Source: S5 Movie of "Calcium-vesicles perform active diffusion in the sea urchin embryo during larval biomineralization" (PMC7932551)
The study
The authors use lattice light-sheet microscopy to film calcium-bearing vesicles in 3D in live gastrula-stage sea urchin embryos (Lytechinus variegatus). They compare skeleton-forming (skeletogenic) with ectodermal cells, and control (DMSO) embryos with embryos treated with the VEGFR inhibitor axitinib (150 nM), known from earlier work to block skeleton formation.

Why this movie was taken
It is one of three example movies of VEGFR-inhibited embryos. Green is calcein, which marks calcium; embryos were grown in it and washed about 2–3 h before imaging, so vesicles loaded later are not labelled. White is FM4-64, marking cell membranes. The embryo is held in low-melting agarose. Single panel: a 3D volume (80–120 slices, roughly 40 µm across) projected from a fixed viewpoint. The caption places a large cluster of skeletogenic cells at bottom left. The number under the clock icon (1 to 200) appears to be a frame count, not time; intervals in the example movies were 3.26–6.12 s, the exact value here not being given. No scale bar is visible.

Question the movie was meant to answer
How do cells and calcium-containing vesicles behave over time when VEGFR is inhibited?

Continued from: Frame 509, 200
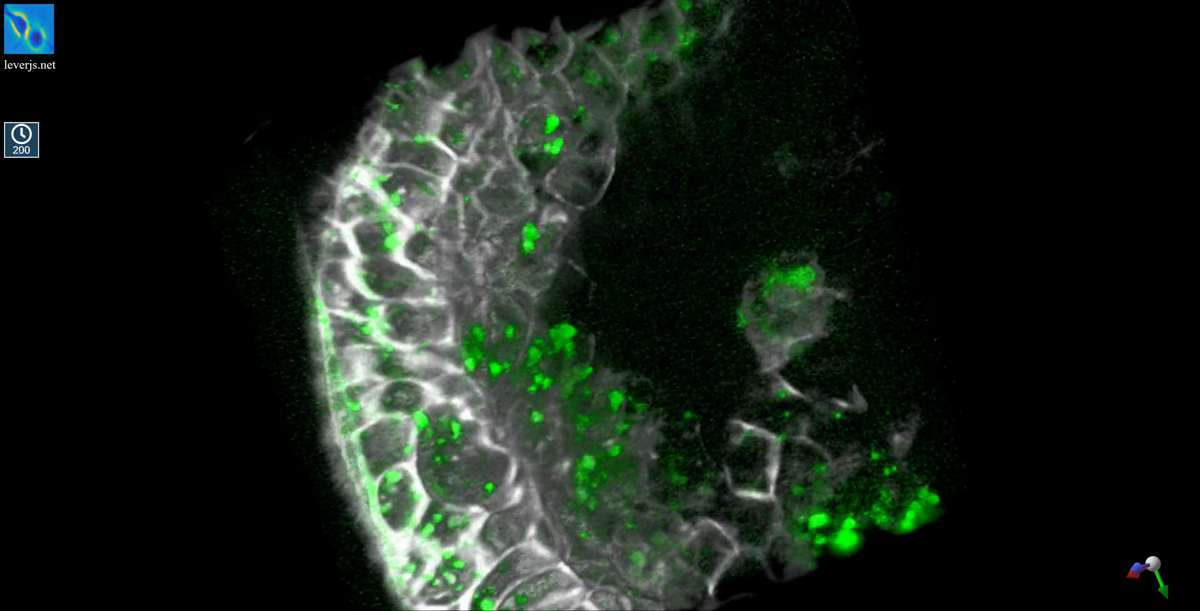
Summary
In the sea urchin gastrula, ectodermal VEGF normally directs skeletogenic cells to build calcite spicules, and calcium vesicles are thought to supply the mineral. Here the receptor is blocked. Over 200 clock steps (about 11–20 minutes at the example intervals), cells of the large cluster kept their calcein-filled vesicles, which jostled, crowded and parted mostly within cell outlines.

A second calcein-rich group, probably also skeletogenic, was more active at its surface. An early strand to the cluster was lost by about clock 65–81. Spiky processes then extended and collapsed; faint filopodia spanned the gap on and off from about 90–98, and a thick process seemed to reach the cluster by 130. It thinned by 142–149. A slender link formed from one remaining filopodium by about 157, stayed clear to 187, and left faint traces on the same path to the end. Probing is probably actin-driven. Across the blastocoel, a third calcein-rich group came gradually into view, and a rounded cell, distinct from about clock 84–90, reshaped its attachment. No spicule-like rod appeared. Abrupt, tissue-wide calcein changes run opposite to FM4-64 and late ones also tint the empty blastocoel, so they reflect display scaling, not calcium uptake.

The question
The movie answers partly. With VEGFR inhibited, calcium vesicles persist and keep moving, locally and without a shared direction; compare the cluster at clocks 1, 65, 130 and 164. Cell bodies move little, while processes extend and withdraw repeatedly (65, 81, 130, 149). So neither vesicle motion nor protrusion strictly requires VEGFR signalling, if the drug blocked the receptor fully. Other work describes vesicle motion in skeletogenic cells as active diffusion, with a diffusion length inversely related to the strength and activity of the actomyosin network [PMC10994658]; undirected jostling here fits that. No calcein body visibly crossed a link. No calcein-labelled rod formed, whereas the study's control movie with a small spicule shows a bright calcein triradiate among its skeletogenic cells; mineral deposited after the wash could still be missed. Changing signal scaling, slow changes in depth and the projection prevent reliable tracking. The movie alone cannot show whether inhibition changes speed or directionality; that needs 3D tracks compared with controls.

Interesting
1. The thick contact was short-lived, while a thin one lasted at least 30 steps without thickening (clocks 130, 142, 157, 187). VEGFR signalling might permit fusion or filling of a contact, but turnover alone is not a defect: in the control movie before spicule formation, a vesicle-filled arm also stretched between groups and then separated, with calcein bodies ending on the far side. Loss of the fusion protein KirrelL leaves filopodial contacts that do not fuse [PMC8903837]. I am fairly sure of the thinning, unsure of its cause. Compare link lifetimes in control and inhibited embryos with membrane-GFP, and test fusion by transfer of a photoconverted cytoplasmic protein.

2. Vesicles flanking a straight membrane in the cluster stayed on their own sides (130, 164). Neighbouring cell bodies may not exchange vesicles there, even if joined elsewhere. Confidence is moderate, because depth could hide a route. Photoconvert labelled vesicles in one cell and follow them in 3D.

3. One ectodermal cell beside the cluster became gradually larger and rounder in outline between about 81 and 182, so borders I called steady did change over the whole movie. No furrow appeared by 200. Mitotic rounding, an embedded mesenchymal cell or a different depth could explain it. Confidence is low. Image a histone marker and lineage markers through the full volume.

